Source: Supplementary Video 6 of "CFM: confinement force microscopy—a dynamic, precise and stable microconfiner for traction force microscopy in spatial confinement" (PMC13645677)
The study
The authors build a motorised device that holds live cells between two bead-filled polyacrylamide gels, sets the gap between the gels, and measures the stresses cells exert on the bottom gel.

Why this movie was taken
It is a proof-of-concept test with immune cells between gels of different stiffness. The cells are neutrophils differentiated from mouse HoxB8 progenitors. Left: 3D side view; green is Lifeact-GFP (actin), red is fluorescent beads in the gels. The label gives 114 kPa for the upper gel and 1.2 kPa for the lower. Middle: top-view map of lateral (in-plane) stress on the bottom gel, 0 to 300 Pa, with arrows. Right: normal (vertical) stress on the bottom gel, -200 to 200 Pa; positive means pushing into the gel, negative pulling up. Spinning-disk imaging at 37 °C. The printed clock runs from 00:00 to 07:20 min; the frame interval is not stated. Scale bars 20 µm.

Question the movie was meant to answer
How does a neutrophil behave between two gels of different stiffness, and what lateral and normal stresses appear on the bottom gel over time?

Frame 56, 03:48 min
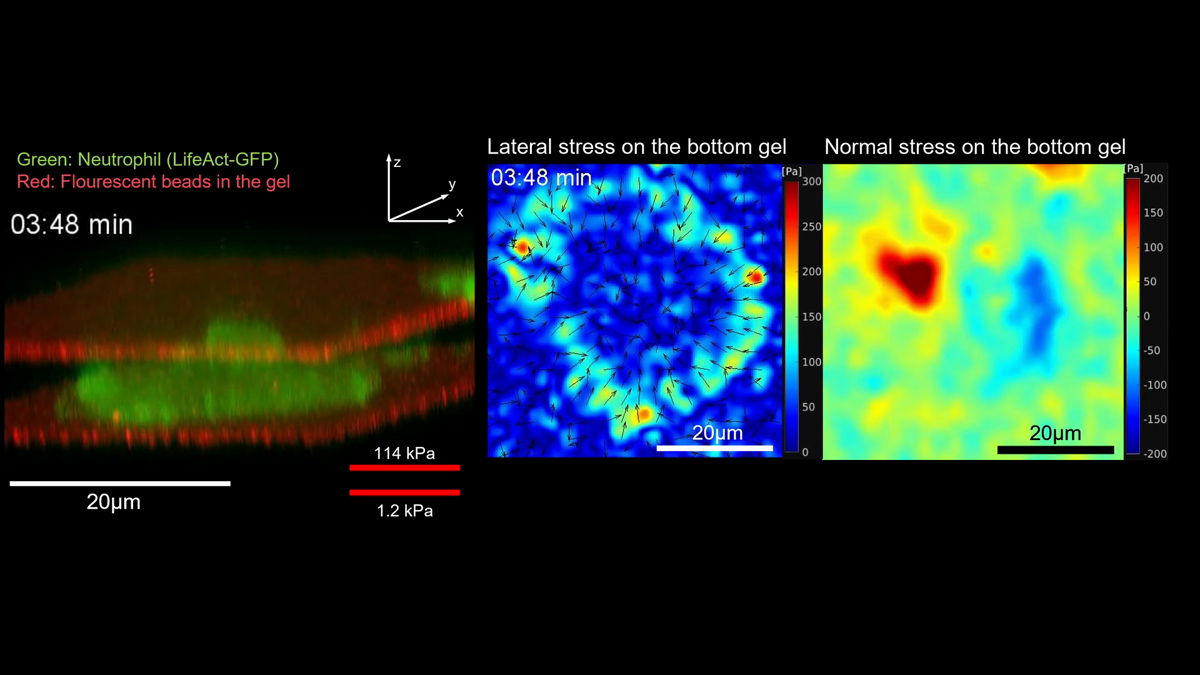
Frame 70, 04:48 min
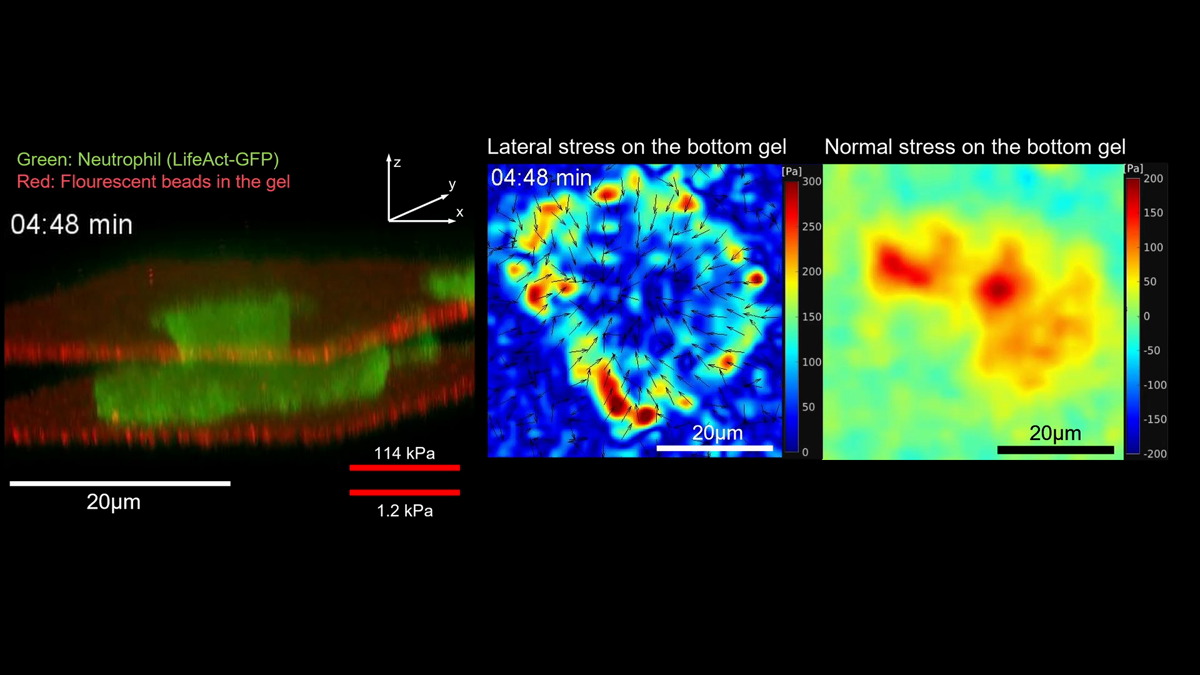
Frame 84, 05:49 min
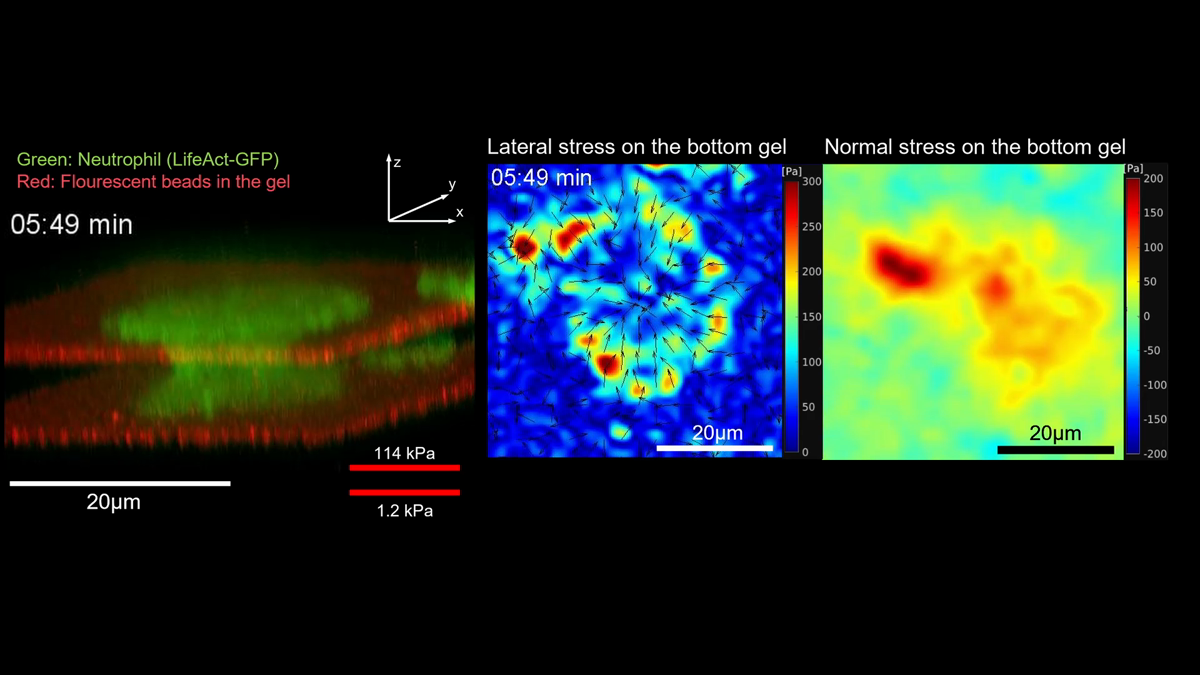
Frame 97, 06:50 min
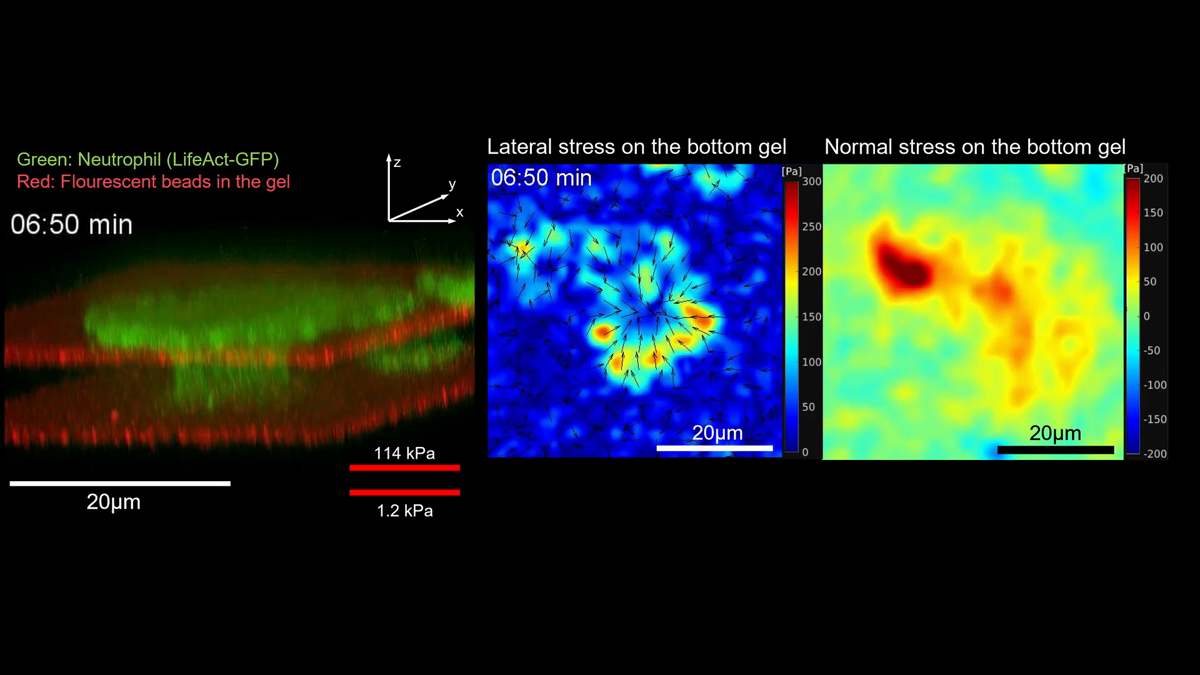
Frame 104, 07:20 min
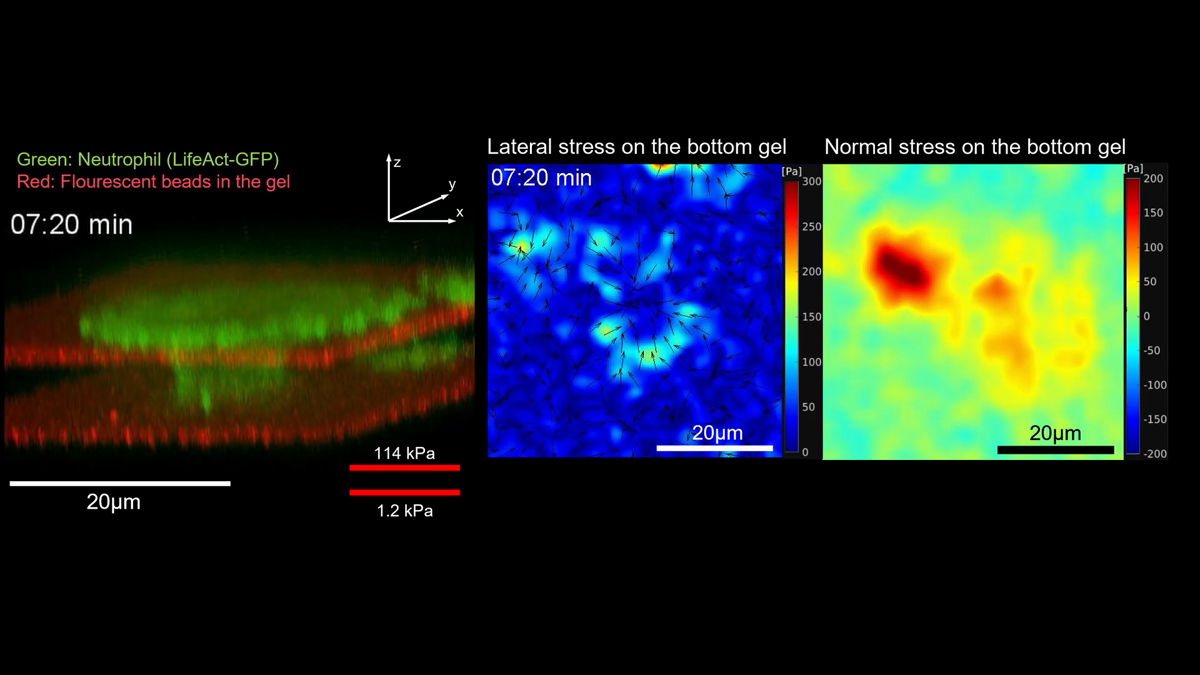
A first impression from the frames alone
Waist of nearly fixed width at the ceiling bead plane while the parts above and below change greatly. Seen: from about 04:03 the ceiling-side lobe has straight, sharp sides and narrows exactly at the bead band. The waist is roughly 8-9 µm at 04:03-04:48, reaches about 11 µm by 05:19, and then hardly changes to 07:20. Over that later period the base shrinks towards the same width and the ceiling-side part spreads to about 30 µm. Two parts of a cell spreading along a flat surface would not be expected to share a fixed neck at that surface. Inference: the neutrophil may be squeezing through an opening, slit or delaminated layer in the upper gel and spreading beyond the beads, as in transmigration through a pore. The earlier notes assumed spreading along the underside. The main alternative is geometric: if the oblique view shows a cut front face and a top face, the waist is only the chord where the cell meets the cut plane. The two readings imply different biology.

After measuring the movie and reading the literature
The "neck" is a cell bridging two gels
In this one recorded cell, what looks like squeezing through a fixed hole in the upper gel is better read as a column of cell bridging the gap between two gels, viewed at an angle so that the column crosses the drawn near edge of the upper gel's surface.

The deciding test, slices through the upper bead layer, cannot be run on this movie. What follows is for one cell in one oblique view.

The first reader asked whether a neutrophil narrows at the upper gel's beads because it squeezes through an opening. The steady narrow region is real; the opening is not supported.

At the upper bead line the cell is 9.9-11.5 µm wide from 04:03 to 07:20, while the part above widens from about 11 to 29 µm and the part below shrinks from about 28 to 11 µm. The reported step from 8-9 to 11 µm is absent. Nor is the narrowing tied to the beads: from 06:20 the narrowest row lies below the line and the stalk there is about 10.5 µm wide.

The view explains why a column looks like a neck inside a gel. Each gel surface is drawn as a bright near edge with a dim red field receding behind it, the two outlines about 83 rows apart. A cell on the underside of the ceiling must appear "above" the bright line. The final disc lies 5-9 to 49-56 rows behind the ceiling's edge; the early base lay 1-2 to 46-48 rows behind the floor's. The remaining offset is about a tenth of the gap. Red signal shows no gap at the near edge or in the field behind it, and the same measurements detect synthetic gaps, though beads pushed aside without a change in brightness would be missed.

The one comparable movie, a reverse transfer from soft ceiling to stiff floor, shows a column within the gap and no fixed neck at a bead layer. One measurement there needs mention: ceiling beads at the cell site dim by about 20% as the cell leaves and then recover, which I read as gel deformation or lensing.

The source paper describes the same event. Supplementary Figure 2 labels the red planes as gel surfaces and draws a waisted bridge; Supplementary Note 3 ties the lateral-stress peak to the cylindrical stage. I put the bridging explanation at about 92% and passage through the gel at about 3%.

Only the column's steady width is left as unplotted. It is seen in one cell, its cause is untested, and the one other column I could measure narrows from 59 to 35 px at mid-gap during transfer. Other opened work covers in-plane neutrophil durotaxis between gels and forces on two opposed surfaces, without this transfer in the passages read. The finding is best treated as a viewing effect on an event the authors already report.

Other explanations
1. Passage through a slit, pore or delaminated layer in the upper gel (about 3%). For: steady straight-sided waist, wide part drawn beyond the beads, disc 4-7 rows higher than expected from the base. Against: no bead gap by two measurements with synthetic controls; narrowest row leaves the line and the stalk is equally narrow; continuous polyacrylamide has pores far below 10 µm (established knowledge). Limit: a displacement of beads that leaves brightness unchanged would be missed.
2. Chord of the cell on a cut front face (about 3%). For: I do not know the clipping used. Against: at x 100-280 base and disc lie behind the front edges, though the early base flank by only 1-2 rows.
3. Lensing or axial blur alone (about 2%). For: authors report cell lensing at the upper gel; edges are streaked along z. Against: same width in the stalk below the line.
4. A column of regulated width is compatible with the best explanation; see novel_case.

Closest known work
PMC13645677 (source, opened with supplements) is the nearest: same event, shown and described as a cylindrical bridge between gels. Left over: the column's width over time, in 1 cell.
PMC11643633 (opened, passages): neutrophils and T cells between two polyacrylamide gels move up an in-plane stiffness gradient; no floor-to-ceiling transfer in those passages.
PMC9061871 (opened, passages): osteoblastic cells between two micropost arrays 10-15 µm apart, forces on both; same two-surface contact, but no transfer or neck in those passages.
PMC12019219 (abstract only): focal-adhesion-independent durotaxis in confined cells.

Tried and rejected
- Threshold 60 at the line: merges stalk, base and a neighbouring cell (12-22 µm).
- Threshold 90 in frames 101-104: fails as Lifeact dims.
- Lateral-map footprint extents: contaminated by colour bar and text.
- First edge measurements of base and disc: partly capped by my search window; replaced by a check.
- Steady column width as a repeatable feature: Video 7 counts against it.
- Video 3: top view only.

